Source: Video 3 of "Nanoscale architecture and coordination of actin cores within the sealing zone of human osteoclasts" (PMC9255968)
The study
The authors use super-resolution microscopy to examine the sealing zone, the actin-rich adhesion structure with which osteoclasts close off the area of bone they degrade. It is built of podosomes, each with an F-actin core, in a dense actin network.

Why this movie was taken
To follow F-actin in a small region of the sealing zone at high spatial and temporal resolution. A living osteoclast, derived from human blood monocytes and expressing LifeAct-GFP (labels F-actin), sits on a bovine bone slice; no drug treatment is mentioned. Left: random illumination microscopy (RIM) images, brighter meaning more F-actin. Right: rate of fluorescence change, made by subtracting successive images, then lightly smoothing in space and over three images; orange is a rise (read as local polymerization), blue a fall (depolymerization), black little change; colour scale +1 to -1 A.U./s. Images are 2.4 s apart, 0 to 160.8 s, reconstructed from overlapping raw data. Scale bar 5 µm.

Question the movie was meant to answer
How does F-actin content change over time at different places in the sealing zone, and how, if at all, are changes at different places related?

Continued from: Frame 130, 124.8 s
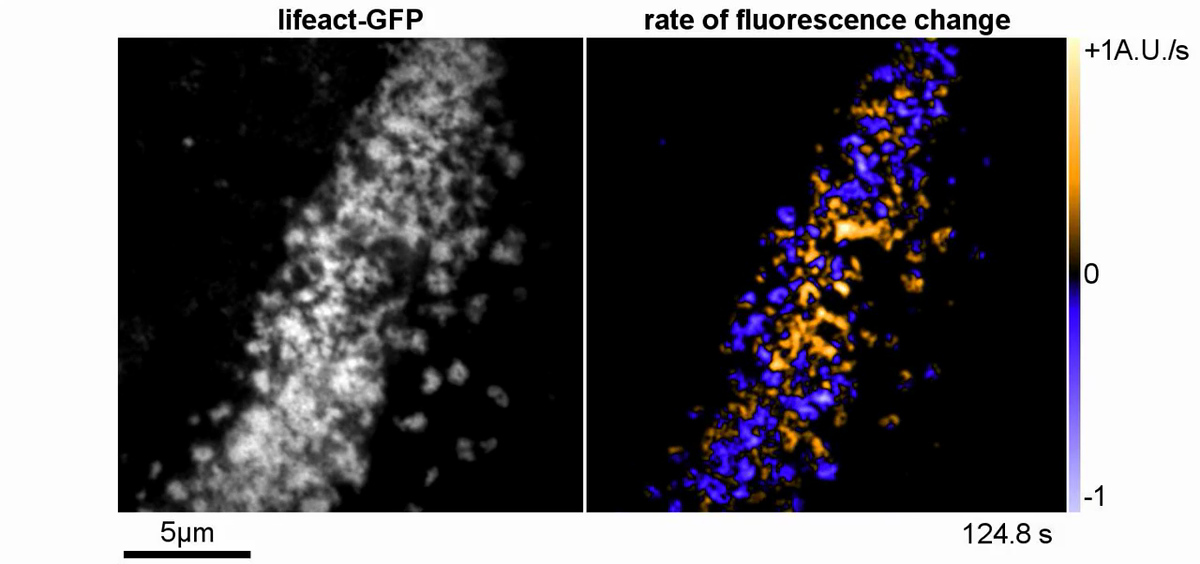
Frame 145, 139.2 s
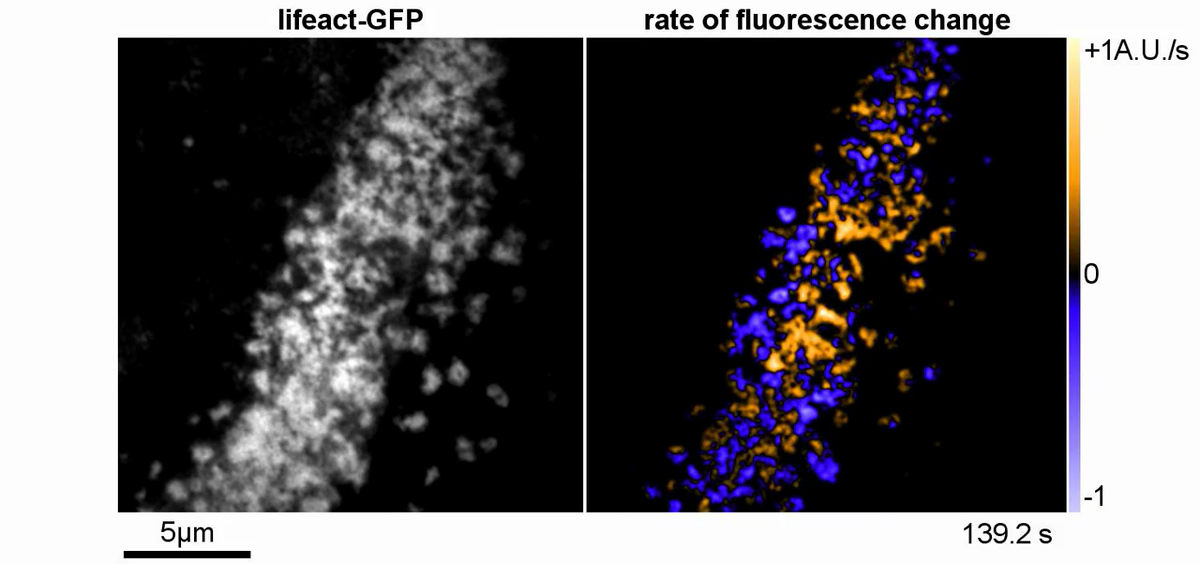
Podosomes around the upper-belt focus are now assembling as a wider group, which strengthens the case for local triggering followed by recruitment of neighbours. The focus itself brightens by about 24% over these 14 s. In the rate map, gain spreads beyond the bar from about 127 to 134 s, both across the belt and up into podosomes that had been losing F-actin. Some of those are already brighter in LifeAct by about 5%, weaker than the original focus, as expected if they joined later. Recruitment is not general: upper-belt podosomes farther from the focus keep losing F-actin, by 13-22% at the strongest sites.

About 4 µm below, the mid-belt gaining group consolidates into a compact patch, with LifeAct gains of 7% to over 30%. On the belt edge away from the isolated clusters, however, several sites pass their peak, dim by 2-5% and join losing neighbours in the map, so opposite phases now lie side by side across the belt. Local competition for actin or redistributed tension could explain this, but neither is visible.

In the lower belt, weak gain breaks up the loss in the map. The branched patch still brightens by about 8%, though its fading in the map suggests that its assembly is about to slow. The strip of podosomes above it loses about 15%, so recruitment remains bounded.

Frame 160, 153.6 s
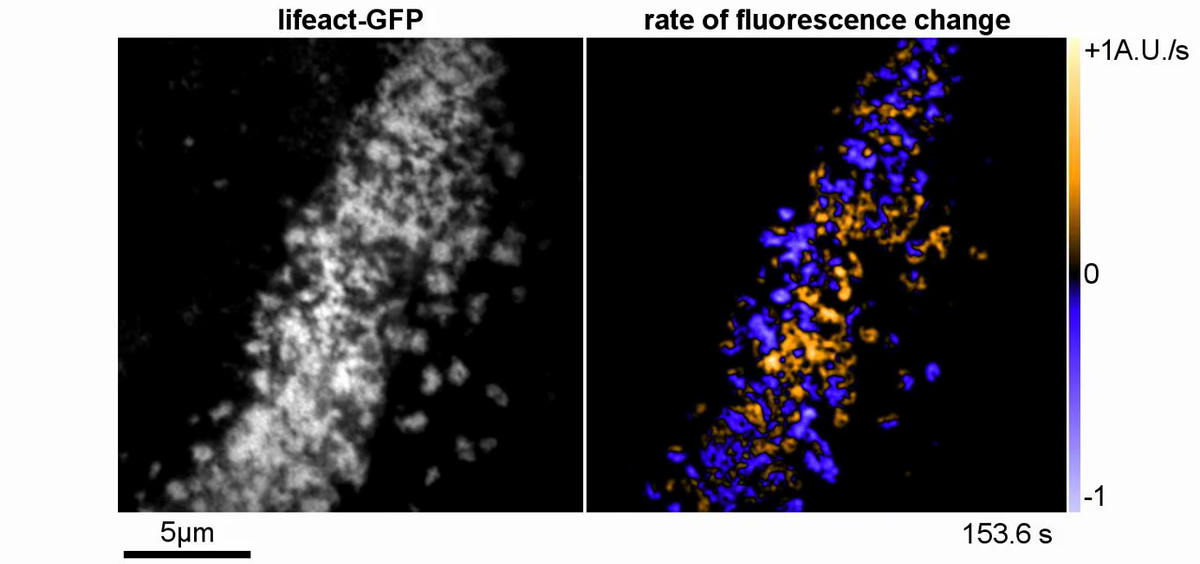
Podosomes around the upper-belt focus are still assembling: the focus brightens by another 16% over these 14 s, after a rise that has lasted more than 50 s, and podosomes above it that joined later brighten by about 7-14%. The rate map, which looks 24 s ahead, weakens at the focus and shows loss advancing mainly from above, so the group's assembly is set to slow, with some late recruits stopping early. A weak or brief coupling to the focus could explain this, but so could independent switching.

The mid-belt group gains strongly, LifeAct rising by 9% to about a third at its sites, although the map predicts slower assembly at its upper end. The strip below it still loses F-actin, by about 11-17%, but in the map small gaining sites appear within it, so that boundary may be weakening. Podosomes on the opposite edge dim by about 4-9%, and losing groups there extend slightly, so opposite phases continue side by side across the belt.

The lower belt as a whole declines by about 1%, and two isolated clusters of mixed sign become mainly losing in the map, with little change yet in LifeAct. The belt's outline and main features persist.

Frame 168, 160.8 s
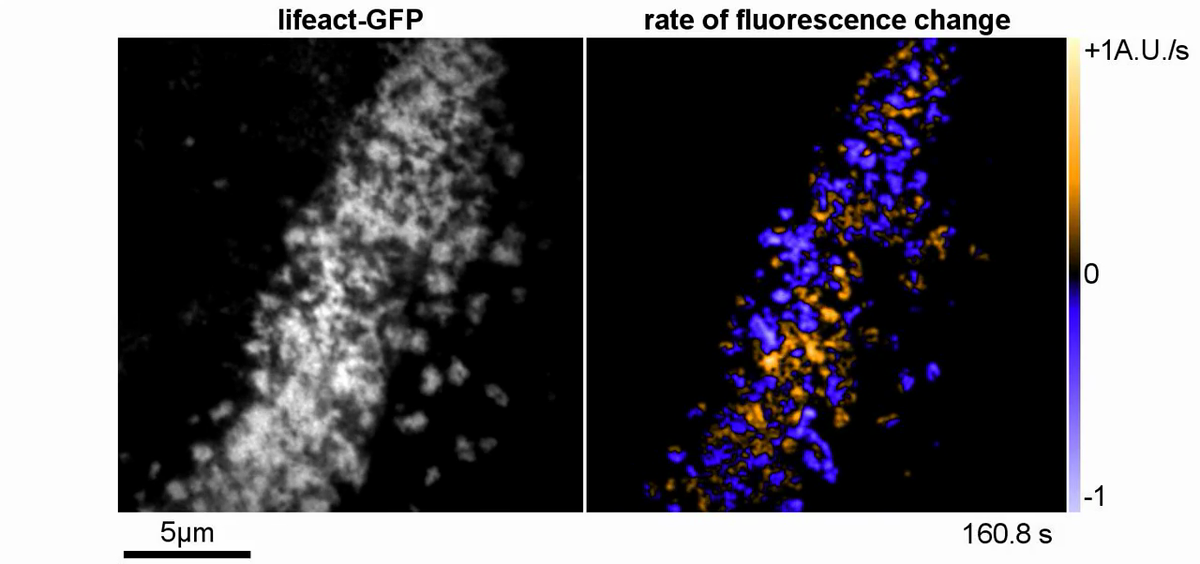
Podosomes in the upper-belt group are beginning to slow their assembly. The focus still brightens, by about 5% over these 7 s, but the bar beside it has reached a plateau. The rate map, looking 24 s ahead, shows gain weakening and fragmenting while losing sites multiply through the group, so net loss there is a prospect rather than something already seen in F-actin. The mid-belt group below still gains 3-9% in LifeAct, though in the map a losing patch grows between its compact core and the gaining sites above. Podosomes on the opposite edge keep losing F-actin, by about 3-7%, so opposite phases have now lain side by side for more than 20 s. In the lower belt, weak gain reappears in the map among losing podosomes, while the losing strip at its flank persists.

Over the whole movie, podosomes commonly rise or fall for 40 s or longer. Beyond a weak change shared by the entire belt, their rates of change are correlated most strongly below 1 µm and hardly at all beyond about 2 µm; some close neighbours still oppose. This fits patchy, short-range coupling within a stable belt. Neighbouring podosomes in macrophages also show short-range synchrony [PMC5062568]. Linking actin and tension are plausible carriers, but this movie does not establish the cause or a regular oscillation.

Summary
The osteoclast maintains its sealing zone through continuous F-actin turnover in a belt of densely packed podosomes. The belt's outline and large-scale layout hold for 160.8 s while its fine F-actin pattern is substantially rearranged. Each rate map matches the LifeAct change over the following 24 s, so the maps smooth and anticipate events; times here come from LifeAct. Mid-belt podosomes lose F-actin patch by patch, most uniformly at about 65-80 s, when loss fills a domain roughly 4 µm long, and its sites turn to gain one after another between about 96 and 122 s. A streak just above them assembles from about 36 s. A separate upper-belt focus gains from about 100 s, neighbours join, and it is still rising, more slowly, at 160.8 s. Mean belt signal rises about 7% to 65 s and returns nearly to its start, so bleaching does not drive these changes. Linking actin and tension may coordinate neighbours, since such links are known between podosomes [PMC5062568, PMC1779809], but neither is measured here. Staggered turnover may let the belt renew itself without losing adhesion everywhere at once, though sealing itself was not tested.

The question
Largely answered for this one belt. F-actin at each place rises and falls slowly: most cores reverse once or not at all in 160 s, so phases commonly last 40 s or longer, and no regular period can be read. The changes are related over short distances. Beyond a weak belt-wide component, the correlation between rates of change falls from about 0.1 at 1 µm to almost nothing at 2 µm. Groups of 4-5 µm in the maps are therefore probably several local groups in temporary agreement. The 48.0 s frame shows mid-belt loss below a newly gaining streak; 88.8 s shows the connected gaining band beside neighbours about to lose; 124.8 s shows mid-belt gain alongside the upper focus; 160.8 s shows opposite phases across the belt. Proximity favours agreement but does not guarantee it. The cause remains open; more cells, and perturbation of myosin II or actin crosslinkers, would test it.

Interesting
1. Isolated clusters beside the belt also fluctuate and reverse. One loses over a third of its signal by about 70 s and then recovers much of it; another gains until about 115 s and then fades; a third dwindles without recovering. Dense packing may synchronise turnover without being needed to generate it. Reversal is fairly certain, the interpretation moderate. Compare isolated and packed podosomes with focus tracking, with and without myosin II inhibition.

2. Three small F-actin clusters on the lower belt edge away from the isolated clusters are faint at 0 s, distinct by 88.8 s and several times brighter; two partly fade by the end. They may be new podosomes at the belt's margin. Confidence is moderate: image sharpness is steady, but local entry into focus could look alike. Volumetric imaging with vinculin or a core marker would test this.

3. The strong gaining bar at 124.8 s borders an actin-poor notch in the belt, whose faint signal roughly doubles by the end although it stays dark. Assembly there could be local repair, triggered by altered tension at the gap. The position is clear, but repair is speculative. Laser-cutting small gaps and measuring nearby assembly would test it.

